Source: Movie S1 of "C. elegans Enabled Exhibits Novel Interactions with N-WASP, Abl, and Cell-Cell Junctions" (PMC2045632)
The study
The authors ask what the actin regulators UNC-34 (Ena/VASP) and WSP-1 (N-WASP) do in the epidermis of developing C. elegans embryos, both in cell migration and at cell-cell junctions. They film living embryos that are wild-type or lack one or more of these proteins.

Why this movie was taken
It is the wild-type reference for embryos lacking both UNC-34 and WSP-1. One living embryo expresses AJM-1::GFP, which marks the apical junctions of epithelial cells; the signal is shown in white on black. The period filmed covers the stage of epidermal morphogenesis called ventral enclosure. Single panel; each frame is a projection from a 4D multiphoton recording, nominally a ventral view with anterior to the left. Frames are 180 s apart; the file has 60 frames, so about 3 h if every time point is included. No clock, labels or scale bar are seen in the first and last frames; pixel size is not given.

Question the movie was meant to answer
How do the junction-outlined epidermal cells and the embryo's overall shape change over time in a normal embryo?

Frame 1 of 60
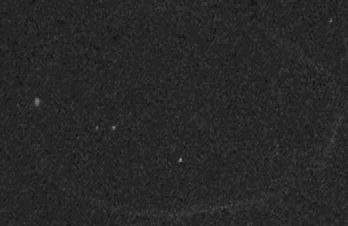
The embryo's epidermis is a single epithelial sheet, born dorsally and laterally, that must spread over the exposed neuroblasts and seal along the ventral midline. From other work, two pairs of anterior leading cells extend actin-rich protrusions and meet first; the more posterior ventral "pocket" cells follow, probably drawn together partly by an actomyosin purse string (PMC13072950). New junctions then join left to right, and circumferential actin bundles anchored at junctions squeeze the ball-shaped embryo into a worm. WSP-1 drives branched actin nucleation through Arp2/3, whereas UNC-34 promotes filament elongation, so losing both could impair migration or junctions; this wild-type embryo sets the normal course. AJM-1 sits in the apical junction just basal to the cadherin–catenin complex, so its GFP outlines epithelial cells but does not report actin or protrusions.

At this point the embryo shows no resolvable junctional network on its ventral side. A faint curved rim, probably the embryo's edge or eggshell, suggests a rounded, unelongated body, and the few isolated puncta trace no cell borders; they could be early AJM-1 clusters, autofluorescent granules or debris. The ventral surface is probably still bare neuroblasts, which have no epithelial junctions to mark. The dorsal epidermis lies out of view, so whether it has already gathered AJM-1::GFP into belts cannot be told, and the ventral gap cannot yet be staged.

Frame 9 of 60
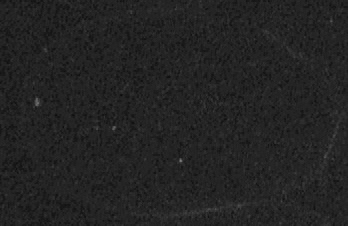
The epidermis has not yet reached the part of the embryo that this ventral view shows: after about 24 minutes, no continuous AJM-1::GFP belts outline cells, and neither leading cells nor a ventral gap can be identified. Dorsal cells, out of view, may already have belts. The embryo keeps its rounded outline, so it has not measurably begun to elongate. Its rim looks thinner and crisper along the posterior end and flanks, which could be early junctional signal seen edge-on, but eggshell or surface background in better focus would look the same. Faint streaks inside the embryo in the current frame barely exceed noise and do not yet count as junctions.

The main puncta stayed in place and did not extend into lines. This weakens the earlier suggestion that they are AJM-1 clusters, since junctional foci would be expected to shift with their cells or join into belts; they are more likely fixed debris, granules or detector artefacts. Epidermal cells may already be migrating, but this marker cannot yet show it.

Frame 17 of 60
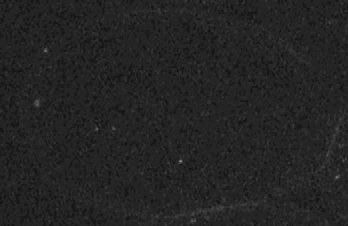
The ventral side still shows no traceable junctional belts about 48 minutes into the recording, so neither ventral migration nor sealing can be followed yet. The embryo keeps the same rounded, unelongated outline, meaning any contraction of the circumferential actin bundles has not yet changed its overall shape. Because AJM-1::GFP normally outlines epidermal cells by the time they enclose the ventral side, the embryo is probably still before enclosure; its epidermis may carry little reporter so far, or may be outlined only dorsally, beyond this view.

The anterior and central puncta hold their positions, further supporting inert granules or artefacts rather than assembling junctions. A few new specks appear near the posterior end and along one flank in the latest frames. They could be early AJM-1 clusters, but they lie at or just outside the rim, so a neighbouring embryo or surface debris is equally plausible. Junctional clusters should multiply and link into cell borders.

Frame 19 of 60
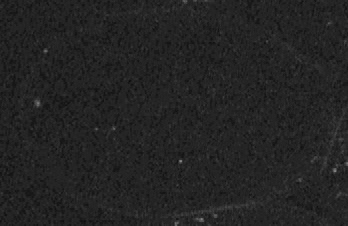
The epidermis has probably only just begun to gather AJM-1::GFP where this view can see it, with a few foci along the posterior margin and no continuous belts at about 54 minutes. Within six minutes, bright foci multiply around the posterior end and along both flanks, but most lie outside the curved rim, at the borders of the field, and so more likely belong to neighbouring embryos pressed against this one. Only a few faint foci lie on or just inside the rim near the posterior end, where they would be this embryo's own.

In other embryonic epithelia of C. elegans, junction proteins first collect as apical spots that later fuse into belts, so such foci could be early junctions. A dorsolateral origin of the epidermis would also place the first of them at the margin of a ventral view, leaving the uncovered ventral centre dark. The anterior and central puncta stay fixed, still behaving as inert spots. Neither ventral migration nor elongation is visible.

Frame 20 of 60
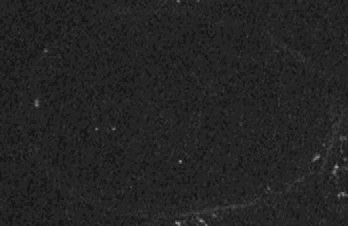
The cells at the posterior margin are probably adding AJM-1::GFP to junctional clusters that already existed, though they still have no continuous belts. Most peripheral foci reappear close to where they were three minutes ago, so they are not detector flicker. One just inside the curved rim has brightened into a short bar, and another just outside it now looks elongated, as expected if clusters grow or merge along a cell border. A nearby focus has faded, however, and one interval cannot separate assembly from a small focal shift or rotation.

The foci show no consistent inward shift, so ventral migration is not yet detectable. They still lie on both sides of the rim: it could be an inner contour of this embryo, with epidermis beyond it, or the outer foci could belong to a neighbour. The anterior and central puncta stay fixed, and the embryo has not visibly elongated.

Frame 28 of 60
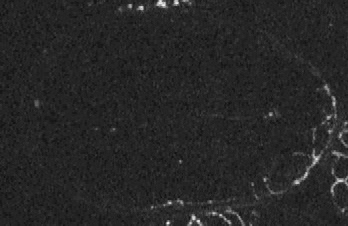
The posterior and flank epidermal cells are assembling their apical junctions, joining scattered AJM-1::GFP clusters into continuous belts within about 24 minutes. Short bars first become a beaded chain along the posterior margin, and from about frame 25 a second chain runs forward along one flank to mid-body while the opposite flank stays dark, perhaps because the embryo lies slightly tilted. The beads then brighten and fuse, and finer borders branch inward, meeting the marginal belt at a vertex where several cells probably touch. AJM-1 is probably being recruited to cadherin-based contacts that already existed, so new borders need not mean cells have moved. Some arcs still end blindly toward the bare ventral centre, so the cells are only partly outlined and enclosure is not yet visible.

Closed, rounded outlines beyond the rim, separated from these belts by a dark gap, support giving the outer foci to neighbouring embryos.

A clump and a faint lengthwise line also appear deep in the posterior midline, possibly apical junctions of the gut or hindgut primordium. The embryo remains rounded and unelongated.

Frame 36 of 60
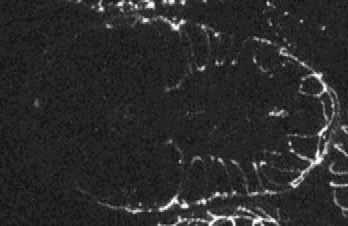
The epidermis is now visibly enclosing the embryo: ventral cells from both flanks are spreading over the neuroblasts toward the midline. AJM-1::GFP fills in the flank belts, probably the borders with lateral seam cells, then marks side-by-side contacts that lengthen ventrally. Recruitment to existing contacts may account for some early growth, but the tips themselves advance, fastest over the last 9 to 12 minutes, so this is real movement.

The anteriormost marked borders, probably of leading cells, project farthest, curving toward each other across a gap about half as wide as the one behind them. Shorter, finger-like borders of probable pocket cells follow. Many end in bright foci, while the free edge between them stays mostly dark, as expected where cells lack an epithelial partner. Actin protrusions probably pull the leaders, but AJM-1 cannot show them.

The posterior midline clump brightens and lengthens along the axis, strengthening the gut or hindgut reading. The two sides have not met, and the embryo remains unelongated.

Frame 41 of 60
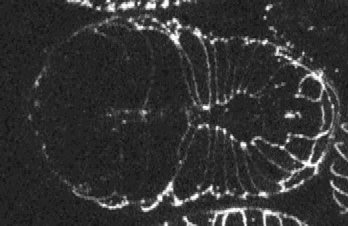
The epidermis is closing from anterior to posterior: the leading cells reach the midline about 6 to 9 minutes into this interval, and the pocket cells follow. A faint AJM-1::GFP bridge then links the leading cells' opposing borders, probably nascent left-right junctions whose belts are still incomplete. Behind them, the anterior pocket cells close to about a fifth of their earlier separation, while those farther back only roughly halve theirs, leaving a teardrop-shaped opening.

The pocket cells stretch into tall wedges as their tips crowd together, and bright foci now form a nearly continuous beaded edge along part of one side. This fits edge shortening by an actomyosin purse string, though active crawling could contribute and neither actin nor myosin is labelled.

In the head, faint borders reach toward a broken midline line, possibly head epidermis or the pharyngeal primordium beneath. New foci also line the head margin. The isolated anterior spot now lies among them, but it has not moved while the tissue around it has, so it is still best read as inert. The embryo has not clearly elongated.

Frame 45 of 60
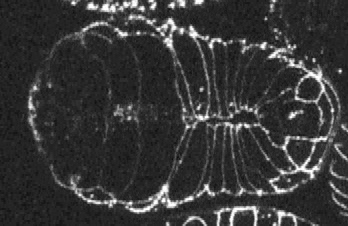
The pocket cells are drawing the ventral opening shut: over 12 minutes the teardrop shrinks to a narrow anterior slit and a small posterior pocket. At its widest the gap loses about two-thirds of its width, with both sides advancing similarly, quickly for the first six minutes and then more slowly. The beaded free edges become almost continuous and a border now bounds the opening posteriorly, while pocket-cell tips crowd around it. This strengthens the purse-string reading, though myosin remains unseen. Near the leading cells, AJM-1::GFP brightens at the midline as left and right edges meet, probably maturing the new junctions; farther back they still run as two parallel lines, so sealing is incomplete.

Meanwhile head epidermal cells probably spread forward: two transverse borders move steadily anteriorly, now reaching nearly from flank to flank. The midline foci between them gather into a compact cluster, perhaps pharyngeal. The embryo has not clearly elongated.

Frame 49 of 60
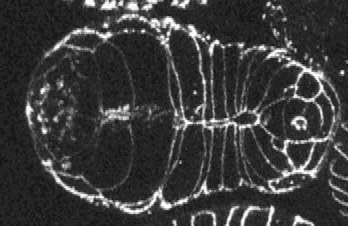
The left and right ventral cells are converting closure into a continuous seal. Behind the leading cells, their opposed edges merge into one midline AJM-1::GFP belt; a narrow double line persists farther back. The posterior pocket barely shrinks, but its beaded rim becomes a smoother, closed belt. Junction assembly therefore continues while closure slows, perhaps as crowded cell tips resist further narrowing.

Deeper epithelia also seem to be organizing. In the head, scattered midline foci align into parallel, lengthwise bars, probably pharyngeal cells lining up junctions around a future lumen. Just behind the leading cells, a small loop forms beside the ventral midline and opens into a hook; it lies in line with the pharyngeal row, so it is probably also internal, perhaps the front of the gut or the excretory duct. In the tail, the clump opens into a small ring, favouring a hindgut or rectal tube seen end-on.

Head borders creep forward while foci multiply in a broad cluster near the anterior tip. These could be junctions of forming sensory organs or mouth-region epithelium, although slight head rotation could bring them into view. The trunk narrows by roughly a tenth while the head keeps its width, possibly early constriction or the start of a ventral fold, but the embryo has not clearly lengthened.

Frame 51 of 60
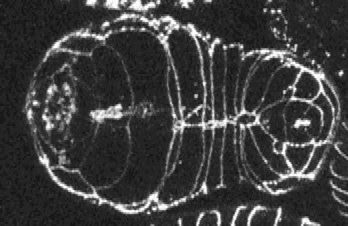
The head's internal epithelia are becoming more ordered while the ventral seal tightens. The probable pharyngeal junctions thicken into a solid bar whose front end advances toward the mouth, mostly in the last three minutes; the foci ahead of it draw into a compact oval ring. In other work, arcade cells join the pharynx to the epidermis (PMC7900421), so these sets may be moving toward connection, though a small head tilt could add to the shift.

Along the trunk, the remaining double line narrows into a beaded, nearly single midline belt, and the posterior pocket shortens again, so closure is slow but not stalled. Just behind the leading cells, the hooked contact beside the midline straightens into an oblique border that appears to run from the midline to a neighbouring contact. It still lies close to the line of the pharyngeal bar, so it is more likely a deeper junction, perhaps of the front of the gut or the excretory duct, than a new contact between surface cells.

The tail ring collapses into a short bar; a narrowing hindgut lumen or slight tilt fits. The waist deepens slightly, but the embryo has not lengthened.

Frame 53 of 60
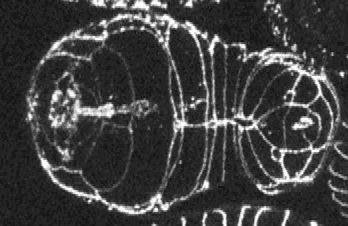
The foregut is probably connecting to the mouth-region epithelium. Within the first three minutes, the probable pharyngeal bar extends forward to the oval ring near the head tip while the ring shifts slightly backward, closing the dark gap, and the link is then thicker at the end. Both parts move, which fits the pharynx and arcade cells drawing together as they polarize and share junctions, as known from other work. Because this is a projection, overlap in depth could exaggerate the contact.

Ventrally, the posterior pocket flattens from an oval to a slit, mostly by its left and right rims approaching, so closure resumes there. A residual purse string or junctional zippering could drive this. The oblique border behind the leading cells breaks into scattered foci along nearly the same line, as a faint, deeper junction would when it is only partly resolved.

The tail bar broadens and tilts, probably with slight tail rotation. The embryo has not clearly lengthened.

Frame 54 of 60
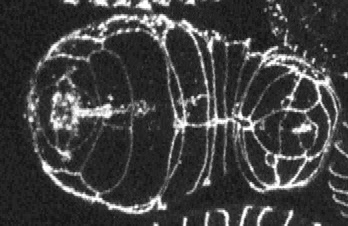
The ventral epidermal cells keep sealing the last gap, now mainly along its length. The posterior pocket loses roughly a third of its length in three minutes as its two ends approach, while its width barely changes. That fits zippering of new left-right junctions at the ends, or tightening of a contractile rim, and contrasts with the sideways flattening just before.

Behind the leading cells, the scattered foci line up again into an oblique AJM-1::GFP border that projects across two neighbouring contacts. It lies well to one side of the sealed ventral midline, where the excretory pore would be expected to open, and near the line of the pharynx, so a deeper junction of the gut or excretory duct is more likely than the pore itself.

The tail's cell borders shift together toward one flank with little change in their connections, so the tail is probably rolling or bending; the accompanying compaction of the hindgut bar may be partly a change of view. The pharyngeal bar stays joined to the mouth-region epithelium, supporting a lasting link. The embryo has not clearly lengthened.

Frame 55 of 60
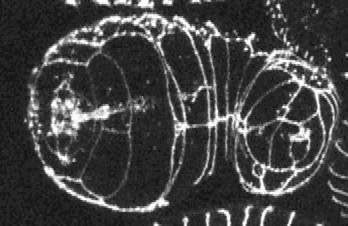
The ventral epidermal cells continue to shorten the last gap: the posterior pocket shrinks from a slit to a small triangle, mainly because its rear corner moves forward while its front end stays nearly in place. In the previous interval both ends approached. Zippering from the rear or residual rim contraction could do this, but the tail is also turning, which may foreshorten the gap.

The tail epidermal cells shift together toward the same flank as before, and their network is largely preserved. This supports rolling or bending rather than neighbour exchange. Against that movement, the presumed hindgut bar changes into a bracket with short arms that now reach a nearby epidermal border. The rectal epithelium may be joining the surface, or a tilted view may be separating overlapping junctions.

The oblique border behind the leading cells becomes more continuous, favouring a real junction, and it moves farther from the ventral midline, toward the flank to which the rear of the pharynx also swings. That favours a deeper position. The lower ends of the trunk borders recede, which fits either rolling or constriction of the waist. The embryo has not clearly lengthened.

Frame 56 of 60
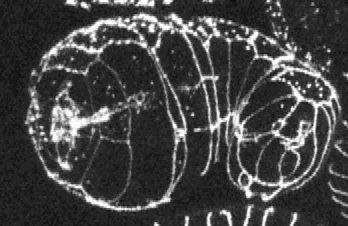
The embryo is turning onto its side, with the tail leading. Trunk and tail epidermal borders move together toward one flank while punctate lateral cells, probably seam cells, come into view along the other and replace its notch with a smooth convex contour. On the receding flank, trunk borders shorten further. Tail cells largely keep their neighbours, so this is rolling and bending, not rearrangement; uneven epidermal tension could contribute but is not shown, and in other work muscle contraction drives shape change mainly after the twofold stage (PMC6027879).

Deeper structures move the opposite way: the rear of the pharyngeal bar, the presumed hindgut and the oblique border behind the leading cells. Such parallax marks the oblique border, now crossing a trunk contact, as internal. It falls almost on the backward extension of the pharyngeal bar, as the front of the gut would, though an excretory junction is not excluded. The hindgut bracket becomes a stepped figure, probably mostly through the changed view.

The posterior pocket is barely resolvable, through closure or foreshortening. The midline belt fades just behind the leading cells, perhaps because it has dipped into the fold at the waist. True lengthening remains unclear.

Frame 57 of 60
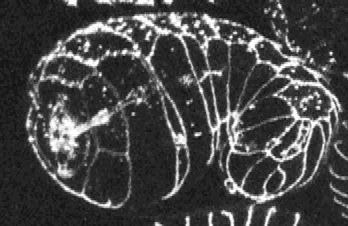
The embryo keeps rolling onto its side while its ventral fold deepens, bringing it closer to a comma shape. The ventral midline junctions and tail borders move together toward the receding flank. On the opposite flank, probable seam cells expose more of their apical faces, outlined by thick, beaded AJM-1::GFP belts. One near the tail now has an almost complete outline. Between head and tail, the receding rim opens into a wider notch and the trunk borders end higher, which fits ventral bending and perhaps early circumferential constriction, although rolling also hides these edges.

The rear of the pharyngeal bar and the oblique border shift against the surface cells, supporting deeper positions; the bar still joins the mouth-region epithelium. The hindgut's stepped figure now resolves into two narrow parallel lines meeting tail borders, as expected of a rectal tube seen lengthwise, so its earlier changing shapes were probably largely effects of viewing angle. Clear lengthening is still not measurable.

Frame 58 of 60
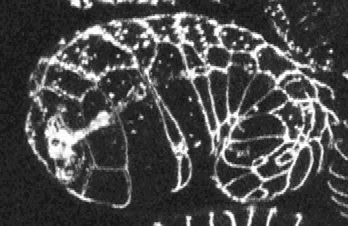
The embryo is still rolling onto its side, and the tail now also curls toward the head, so the comma shape is clearer. The tail's front margin moves forward while the head lobe's rear edge hardly shifts, narrowing the ventral notch. Trunk borders again end higher in it, fitting ventral bending with probable early circumferential constriction, though rolling still hides part of their length.

The probable seam cells turn farther into view and show more complete AJM-1::GFP outlines, with borders beyond them appearing around the tail. Scattered puncta inside the outlines may be reporter outside the belts. The tail cells mostly move as a connected sheet, and the rectal tube's parallel lines become a small nested loop, probably a more end-on view.

The pharyngeal bar stays joined to the mouth-region epithelium, whose cluster becomes brighter and more compact around a dark centre, possibly a future lumen. The bar's rear resolves into a hook-like loop, perhaps pharyngeal bulb junctions. True lengthening remains unproven.

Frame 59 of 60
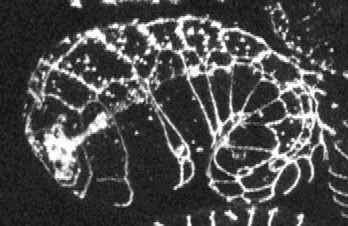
The embryo keeps rolling and curling into its comma shape. Tail borders slide together toward the ventral, receding side while the tail's lower contour hardly changes, so surface is turning out of view. A faint bracket within the tail stays almost still as a border slides down to meet it, parallax that marks it as deeper. The tail's front margin also advances slightly, adding true ventral bending. The trunk's tall ventral cells fan out from a crowded base at the bend, as expected when the ventral side is compressed.

Around the tail's outer curve, two parallel AJM-1::GFP belts with rung-like links become clearer. Their lower end runs toward the small ring taken for the rectum, which favours the posterior gut tube, but a narrow epidermal row remains possible.

The pharyngeal bar stays joined to the mouth region. Its rear loop is now less resolved, breaking into foci, but a loop has held that place through the preceding frames, so it is probably a real junctional ring of the rear pharynx or the valve behind it. The mouth cluster's single dark centre is lost, so that lumen reading stays uncertain. Lengthening remains unproven.

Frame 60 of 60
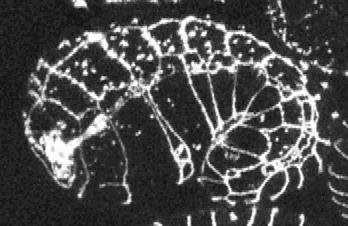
The tail is now folding forward as a unit, so the embryo ends the recording in a clearer comma shape. The tail's front margin advances toward the head while the crowded base of the fan-shaped ventral cells stays almost in place, like a hinge. The faint internal bracket, which held still last time, now moves forward with the surface borders and small rings, so this step includes real ventral bending as well as rolling. Circumferential contraction may contribute, but actin and myosin are unlabelled.

The tail cells keep their neighbours as their shared borders tilt, and the probable seam cells' AJM-1::GFP belts look smoother and more continuous. The ladder around the tail's outer curve is clearer and still reaches down to the small rectal ring, again favouring gut tube over a narrow epidermal row without excluding the latter. In the head, lower borders recede slightly, fitting continued rolling or early constriction; the pharyngeal bar keeps its link to the mouth region.

This wild-type embryo has therefore largely closed its epidermis and bent with its junctional network intact, but substantial elongation lies beyond this recording.

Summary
The epidermis closes the embryo by moving ventral cells over the neuroblasts, joining left to right, then reshaping as a connected sheet. AJM-1::GFP reports its apical junctions; the actin and myosin thought to drive movement are unlabelled. For the first 50 minutes or so, no junctional network was traceable from the ventral side. By 81 minutes, clusters at the posterior and along one flank had joined into belts. By 105 minutes, cells from both flanks were advancing, and the leading cells met at about 111–114 minutes. Pocket cells followed, stretching into wedges around a teardrop-shaped gap that lost about two-thirds of its width in 12 minutes, becoming a slit and small pocket by 132 minutes. At 144 minutes, opposed edges had merged into a midline belt behind the leading cells; the last pocket narrowed until barely resolvable by 165 minutes. Meanwhile probable pharyngeal junctions aligned and met the mouth-region epithelium at about 153–156 minutes. From about 159 minutes the embryo rolled onto its side, and by 177 minutes its tail had folded forward into a comma shape.

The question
The movie answers the question clearly for enclosure and partly for body shape. Ventral cells spread from both flanks (frames 28–36), leading cells met before pocket cells (36–41), and the gap closed quickly, then slowly (41–56), as opposed edges became shared junctions. Cells became tall and narrow near the midline, and the network stayed connected. The trunk narrowed by nearly a fifth between frames 41 and 52 while the head kept its width, so this began before the obvious roll; early constriction is probable, but a deepening ventral fold could also narrow the projected outline. The embryo became a comma by frames 56–60. Rolling then hides ventral borders and mixes with bending, and substantial elongation is not shown. Early epidermal movement (frames 1–27) cannot be judged without marked junctions.

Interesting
First, detectable belts appeared earliest at the posterior margin, yet closure ran anterior to posterior. Geometry may explain this: in the study's double-mutant movie, which also shows the dorsal side, dorsal cells are outlined while the ventral view is still nearly dark, and the posterior margin is where that network first comes into ventral view. Separate timing of junction maturation and migration is thus possible but weakly supported; imaging AJM-1 with a cadherin marker and a uniform membrane label, from several angles, would test it.

Second, probable seam cells contain more AJM-1::GFP puncta inside their outlines than most neighbouring ventral cells, roughly threefold per area in frame 60. These could be apical clusters, or vesicles carrying or recycling reporter. The difference is clear, its meaning uncertain, since a projection can add deeper puncta; a seam marker, endosome markers, photobleaching and endogenously tagged AJM-1 would distinguish these, including an overexpression effect.

Third, the probable pharyngeal bar joined the mouth-region epithelium as the ventral gap was finishing closure, and stayed joined through rolling. In other work, arcade cells, head neuroblasts and anterior epidermis depend on one another during head morphogenesis (PMC13072950), so foregut attachment may be coordinated with epidermal movement, or may simply coincide with ventral closure. The lasting link is fairly convincing, the coordination a guess; pharyngeal and arcade markers in embryos with blocked enclosure would test it.

